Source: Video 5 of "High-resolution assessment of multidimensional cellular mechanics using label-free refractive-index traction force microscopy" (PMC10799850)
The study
The authors develop a label-free method that uses 3D refractive-index (RI) tomography to measure a living cell's shape, its dry mass and the forces it exerts on a soft gel. Forces are calculated from the displacement of 200-nm beads embedded in the gel.

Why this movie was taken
It is the high-speed recording of an activated human CD8+ cytotoxic T cell on a 1.2-kPa polyacrylamide gel coated with anti-CD3/CD28 antibodies. There is no fluorescence. Left: RI in greyscale, side view (XZ, top) and view in the gel plane (XY, bottom); the cell appears bright on black, although the printed RI bar runs from white (1.34) to black (1.39). Bottom right: XY protein (dry-mass) density at the cell surface, dark blue to white, 0-50 fg/µm². Arrows are traction vectors, coloured by their normal component Tz (blue -100 to red +100 Pa); arrow key 200 Pa. Whether traction is absolute or relative to the first frame is not stated for the movie. One volume every 2 s; clock 0-178 s. Scale bar 5 µm.

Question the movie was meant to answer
How do surface protein density and traction vary over seconds in an activated T cell, and are they related?

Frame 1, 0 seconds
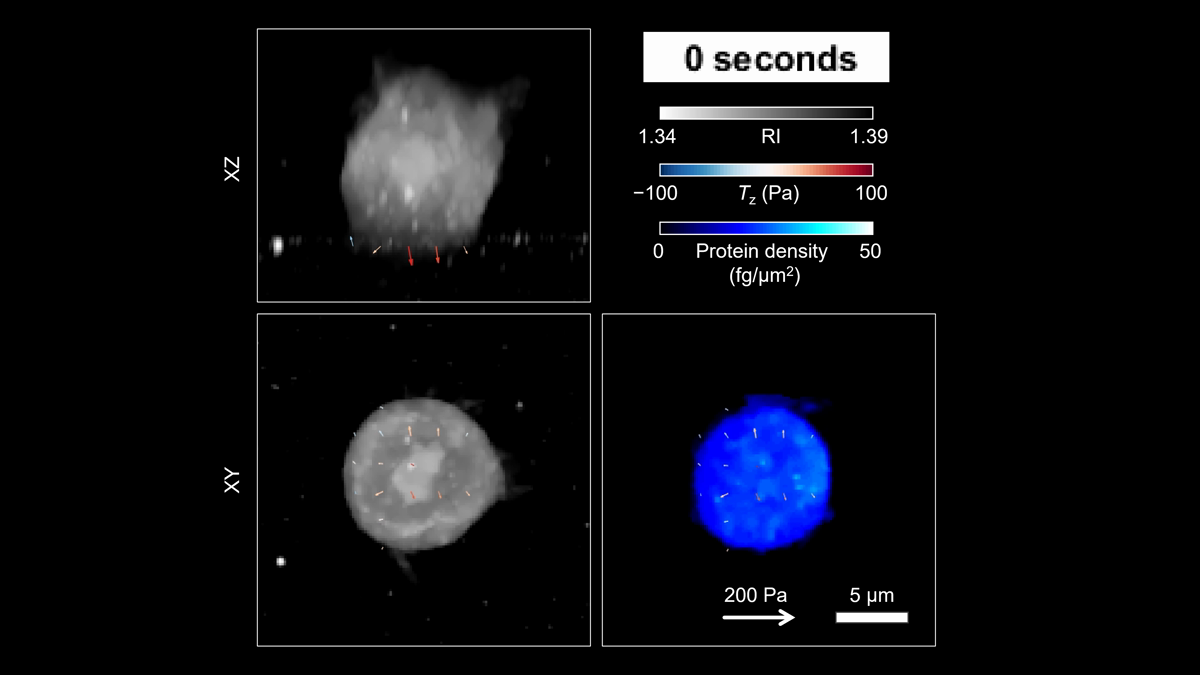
A human CD8+ T cell sits on a soft gel that mimics a target cell: anti-CD3 engages its T-cell receptor complex and anti-CD28 supplies co-stimulation. In other work, this signalling drives actin polymerisation that spreads the contact and forms protrusions, while actin flow and myosin II pull inward (PMC4779853); lytic granules can be brought to the synapse, and force is linked to granule release and perforin pore formation (PMC8966475). Here refractive index reports dry mass, mostly protein, and gel deformation reports force, so the experiment asks whether mass at the cell surface and traction change together within seconds.

The cell is already attached but stays tall and rounded, on a base roughly 9-10 µm wide, with thin protrusions, probably actin-based, around its top and flanks. Dense puncta and a dense central region lie inside, but without labels they cannot be assigned to granules, lipid droplets or nuclear structures. The protein map matches the cell's outline only about 2-3 µm above the gel, so it reports the lower, gel-facing surface rather than the apex. There protein is patchy, mostly around 15-25 fg/µm² and richer along one flank. The cell presses into the gel beneath its centre at about 45-55 Pa by arrow length (the Tz scale reads somewhat higher), while weaker in-plane vectors point mostly outward and one edge vector points up. That resembles pushing more than inward pulling, if these tractions are absolute; relative values would change that reading.

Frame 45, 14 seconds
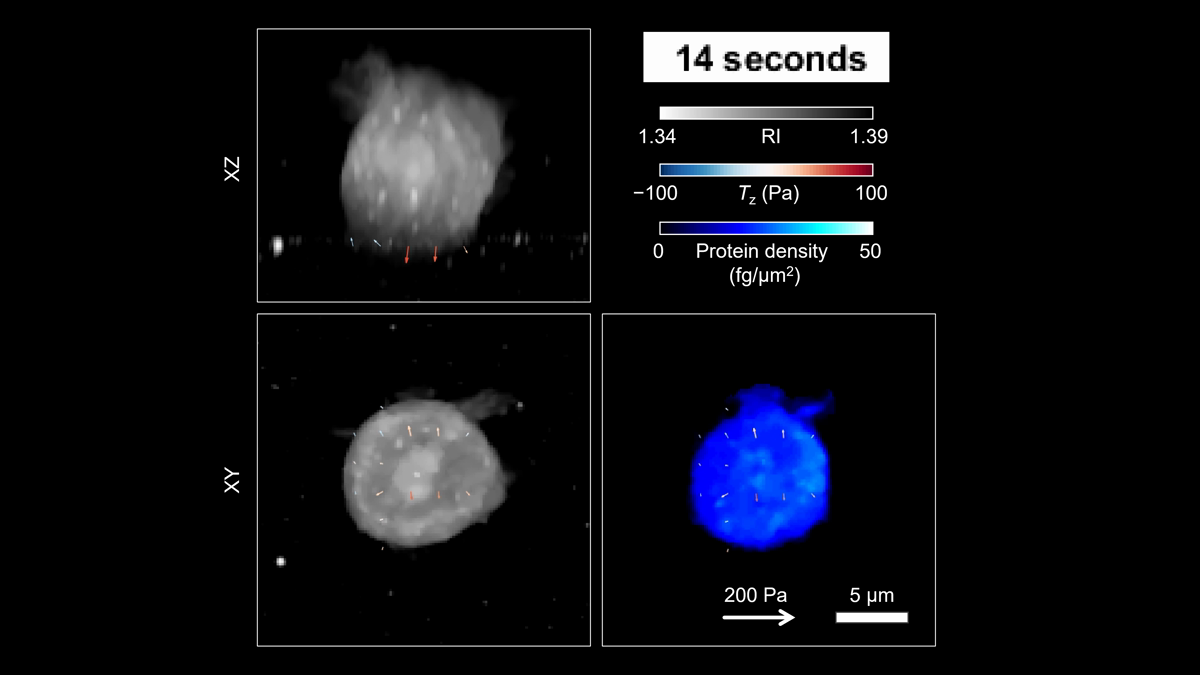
The cell is remodelling its top and flanks within seconds while its grip on the gel changes only a little. Near the apex, a thin veil sweeps out about 3 µm on one side, mostly from about 6 s, as the projection on the opposite side shrinks. A finger and a broader fold lengthen along one flank, and a thin process on the other flank disappears. This speed fits actin-driven ruffling, probably with existing folds swinging as well as new polymerisation. The low flank fold, which lies in the mapped gel-facing layer, carries little protein, roughly 10 fg/µm², against about 15-25 over the body; the richer flank persists while its patches rearrange.

The cell still pushes down beneath its centre, but the stronger vector slackens from about 57 Pa at 4-8 s to just under 50 Pa, not far above the 3-Pa flicker between volumes. The in-plane vectors stay mostly outward. One weak vector inside the contact edge flips from downward to upward by 6 s and stays so, widening the lifted rim slightly. It is on the same side as the apical veil, but the veil lies many micrometres above the gel, so a causal link is only a guess. So far, large surface changes have no comparably large traction response.

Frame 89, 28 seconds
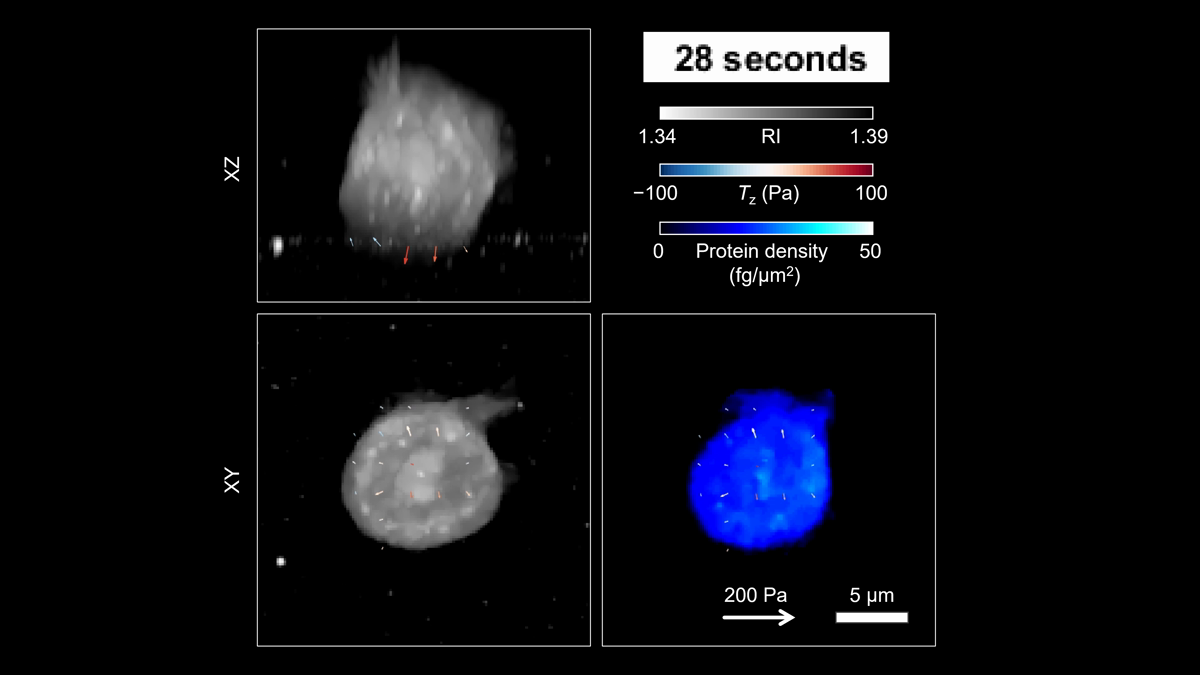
The T cell slackens its push slightly as it keeps reshaping its surface and widens its base. The apical veil that had swept sideways stands up again, most obviously after about 20 s. Its overhang shrinks by roughly 2 µm as it narrows into spikes that end about 1 µm higher. Existing folds probably swing and gather, perhaps with actin bundles growing inside them. Much lower, near the gel, the flank finger broadens at its base into a triangular fold that merges with the neighbouring low fold into a nearly continuous, protein-poor border, while the pointed opposite corner of the body rounds off. The area of the gel-facing layer has grown from about 86 to 92 µm² since the start, so these low folds slightly extend the base.

Protein over the middle of this layer reorganises from a looped patch near 16-18 s into a compact streak, and the richer flank persists. Beneath it, the two central vectors ease from about 51 and 44 Pa to nearer 46 and 40 Pa by 24-28 s, and the lifted vector inside the rim strengthens only slightly. Two weak vectors appear under the new border, possibly only because the outline now covers them. The central streak forms as push declines slightly, which gives no sign that local protein strengthens pushing.

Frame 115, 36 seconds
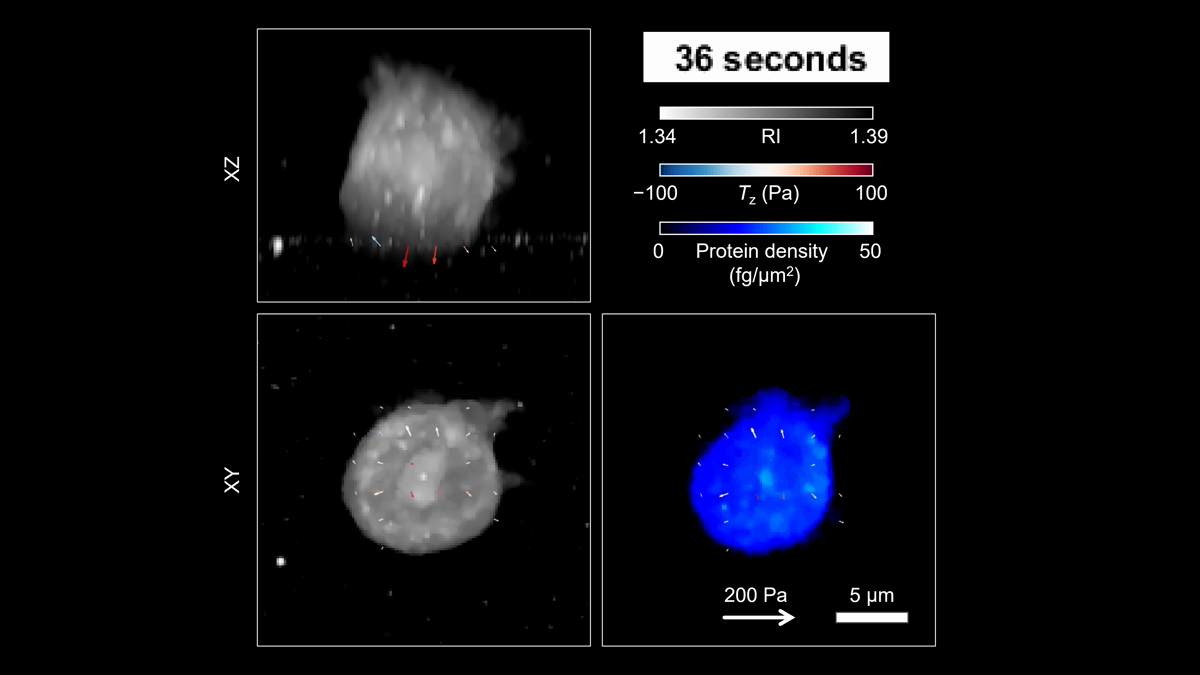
The T cell now recovers and briefly exceeds its earlier push into the gel while its surface keeps ruffling. Beneath the centre, the strongest downward vector rises from a low near 46 Pa at 30-32 s to about 60 Pa at 36 s, and the lifted vector inside the rim also strengthens. Downward and upward loads growing together would fit a cell that presses with its centre as it pulls on its edge, but the rise is small and recent.

The apical spikes shorten by about 1 µm from 30 s and merge into a blunt tuft, probably as actin bundles disassemble or fold back. On the flank near the gel, the triangular fold splits at its tip, its protein-poor corner reaches up to about 1 µm further out, and a second short process grows beside it. The weak outer vectors appearing here from 34 s may only reflect the wider outline.

The central protein streak condenses into a spot of about 30 fg/µm² roughly 1-1.5 µm from the strongest pushing vector, making this the first loose match between protein and force, too brief to establish a link.

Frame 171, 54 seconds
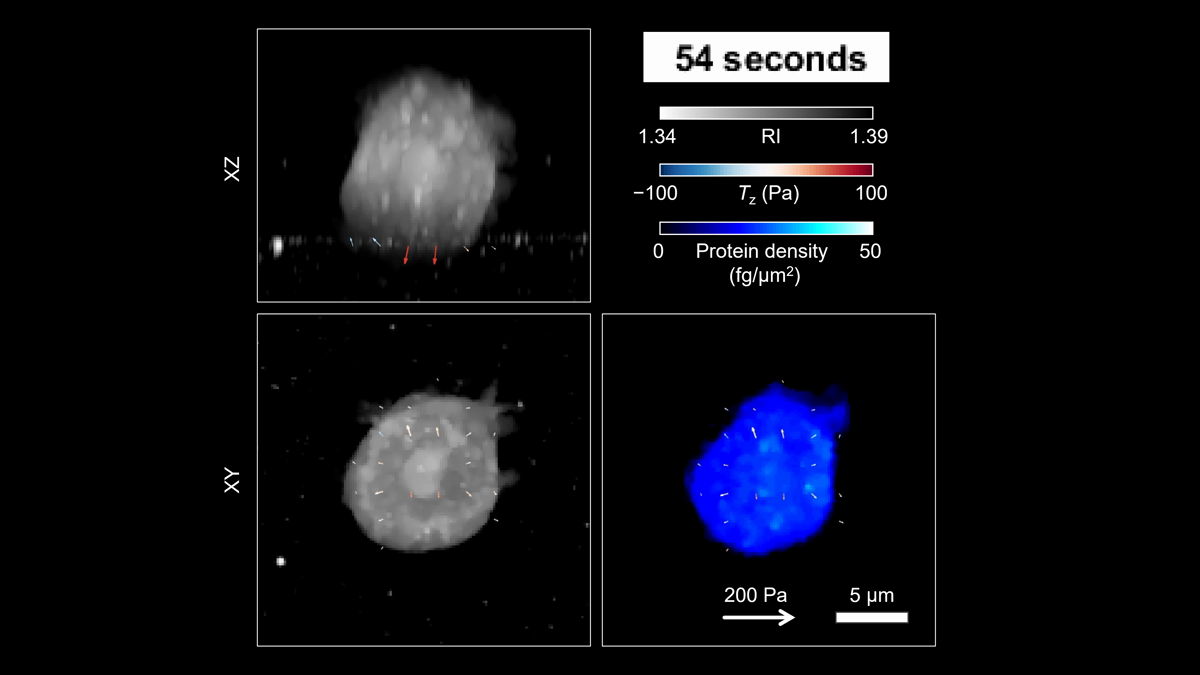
The T cell withdraws its apical tuft and shifts its ruffling toward the flanks, while its central push evens out. The side tuft shrinks into a rounder crown about 1 µm lower, probably as its actin bundles disassemble or fold down. Near the gel, the protein-poor corner finger shortens until about 44 s, then reforms as a broader, upturned veil. New thin processes extend along the border beside it, so protrusion is being relocated rather than shut down. The gel-facing layer has widened to about 98 µm², from 93 µm² at 36 s, so the low folds are still broadening the base.

The central protein spot persists to about 44 s, then breaks into dimmer patches by 48 s, while the richer flank remains. This is too fast for protein synthesis or breakdown to be likely; surface folds and nearby cytoplasm have probably rearranged.

The strongest central push returns to roughly 50 Pa, while its neighbour strengthens from about 45 to just over 50 Pa and now matches it; the rim stays lifted. The peak at 36 s was therefore a brief fluctuation, and load has spread across the centre. Spot and peak force both faded, but such small changes do not establish a link.

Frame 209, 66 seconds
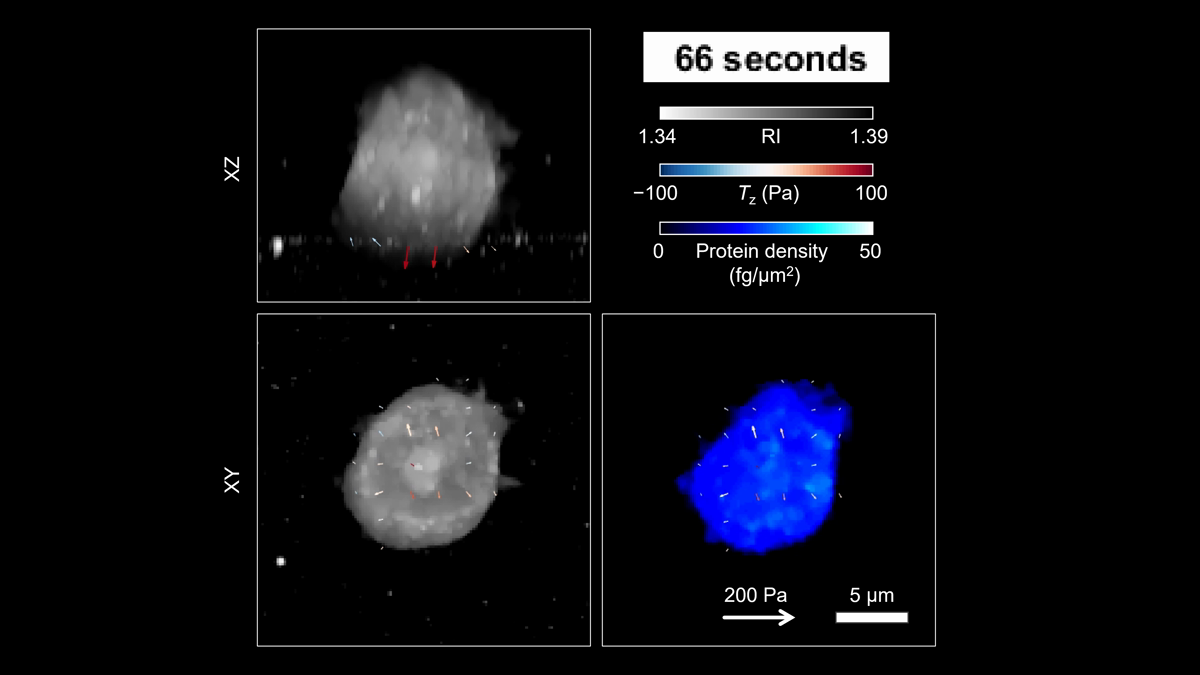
The T cell presses harder into the gel as its base sends out processes on a formerly smooth side. Both downward vectors beneath the centre strengthen from about 50 to roughly 60 Pa, unsteadily: they first reach 60 Pa at 56 s, dip, and peak near 63 and 59 Pa at 66 s. A small downward-pointing vector also shows near the middle of the contact. The lifted rim hardly changes, so this rise, unlike the one at 36 s, is not clearly paired with stronger edge pulling. Contractile actomyosin or actin growth against the gel could cause it, but neither is visible here.

Opposite the protein-rich flank, a protein-poor process extends about 1 µm by 60 s and persists, with a smaller one beside it. It lies within about 3 µm of the gel, so it may be the edge probing the substrate rather than a free ruffle. Its speed suits actin growth or a fold swinging out. Meanwhile the corner veil fragments and shortens, and a flank finger sharpens.

A compact protein spot of about 29 fg/µm² forms beside a central pushing vector at 60-62 s and fades by 66 s, when the push is strongest. Protein and force therefore do not peak together. The low processes appear at about the same time as the first rise in push, around 54-58 s, but one coincidence cannot show that they cause it.

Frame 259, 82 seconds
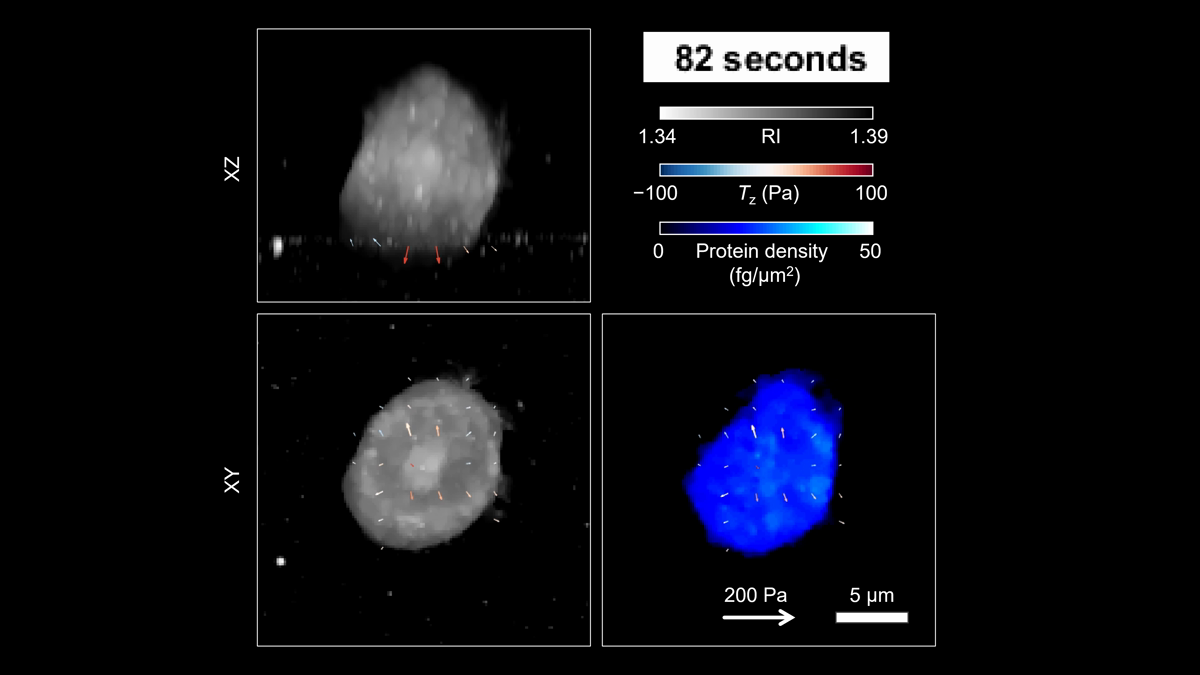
The T cell eases its push into the gel again and tidies its flanks. The central downward vectors stay near 55-60 Pa through most of 68-78 s, with a dip at 72 s, then both fall to roughly 50 Pa by 82 s. As they shorten they splay apart, and in-plane vectors on one side of the centre lengthen slightly. The load may be tilting outward as well as weakening, although these changes are small. The lifted rim persists.

The base reaches its widest so far, about 102 µm² near 72 s, and then begins to draw in. The processes opposite the protein-rich flank are absorbed into a blunt corner, the main one by about 72 s. The corner veil throws out a thin finger at 68 s that is gone by 72 s; a protein-poor veil then spreads about 1 µm beyond one end of the cell. The crown narrows into a cone. Actin assembly and disassembly, with folding, probably drive this turnover.

Protein remains highest on the rich flank, with a patchy central streak. The centre shows no clear protein loss to match the falling force, further weakening a simple link.

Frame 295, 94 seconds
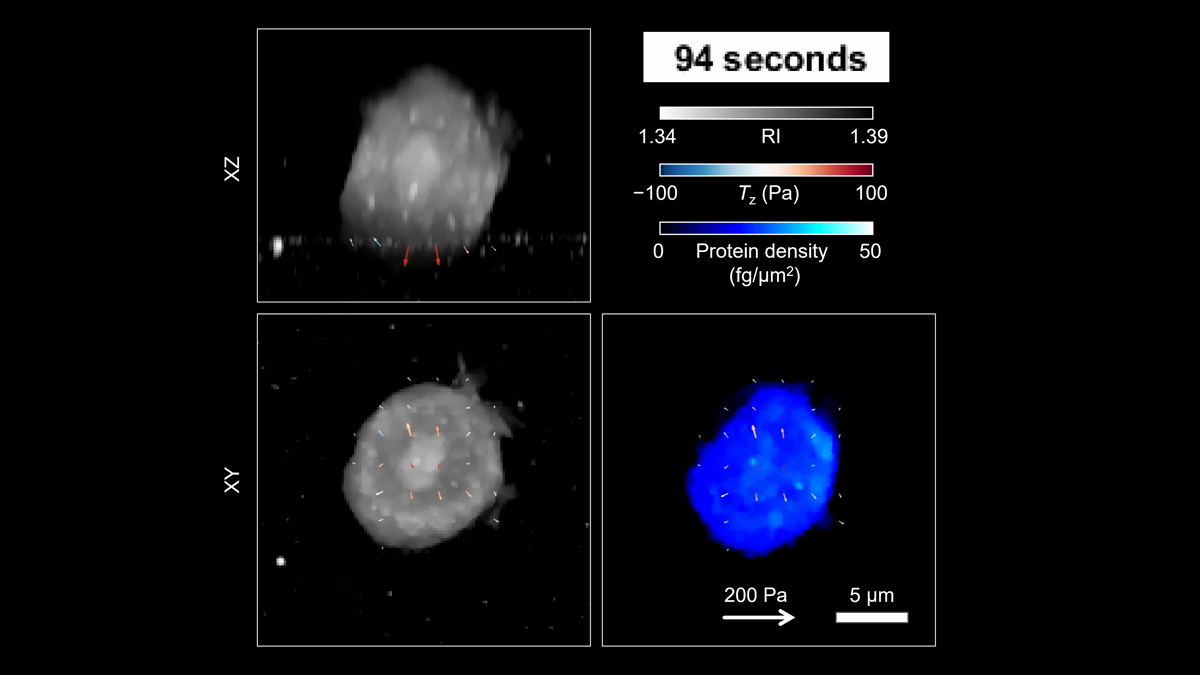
The T cell briefly presses and lifts the gel together, then relaxes the lift while its surface protein becomes more clustered. The lifted vector inside the rim strengthens at 86-90 s, from about 30 to 45 Pa, and the central downward push rises from about 50 to roughly 55-60 Pa. By 94 s the lift is back near its earlier level and the push remains only slightly raised. This pairing resembles 36 s and would fit edge pulling balanced by central pushing, perhaps through actomyosin tension, which is not visible here.

Compact protein spots of roughly 28-30 fg/µm² appear near the centre and beside the rich flank around 88-92 s and persist to 94 s. They overlap the force rise but outlast the rim's response, so the link stays loose. Local folding or dense cytoplasm near the gel-facing surface could produce them.

The protein-poor veil at one end retracts about 1 µm and the base narrows to about 95 µm², while a thin process extends nearby from about 86 s and a fold flares from the upper flank, so protrusion is again relocated, probably by actin turnover.

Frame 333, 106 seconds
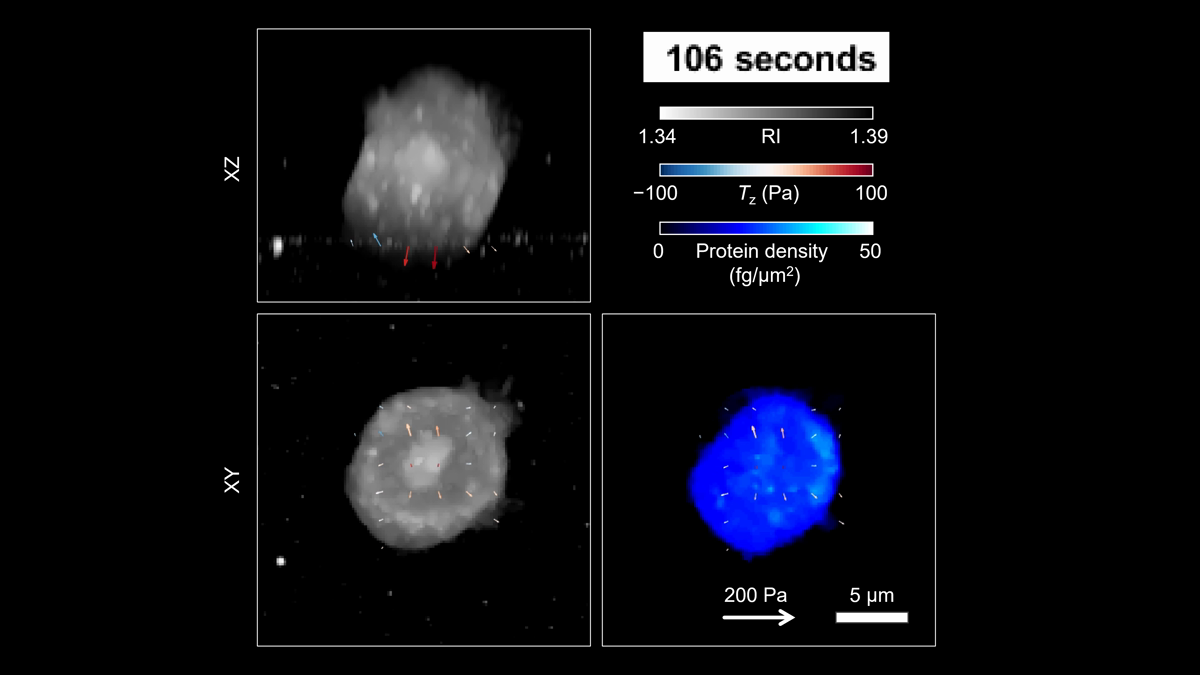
The T cell's rim lift and central push now fluctuate partly independently. The lifted vector strengthens at 98-100 s while the central push hardly changes, eases at 102-104 s, then rises again at 106 s together with one central vector, which reaches roughly 62 Pa as its neighbour stays near 54 Pa. This weakens the earlier suggestion that edge pulling is steadily balanced by central pushing. The last rise spans a single volume and could be measurement noise as well as a brief local contraction or push.

The compact protein spots disperse before that rise: the one beside the rich flank is brightest, about 32 fg/µm², at 100 s and gone by 104 s, and the central one fades by about 100 s. A broad protein-rich crescent remains along the upper rich flank, and small weaker spots return near the centre at 106 s. Protein and force are therefore out of step here, again arguing against a simple link.

The thin process near one end shortens by over 1 µm, mostly by 98 s, into a low tuft. A protein-poor veil remains beside it, and a small flank process persists, probably through continuing actin turnover and folding.

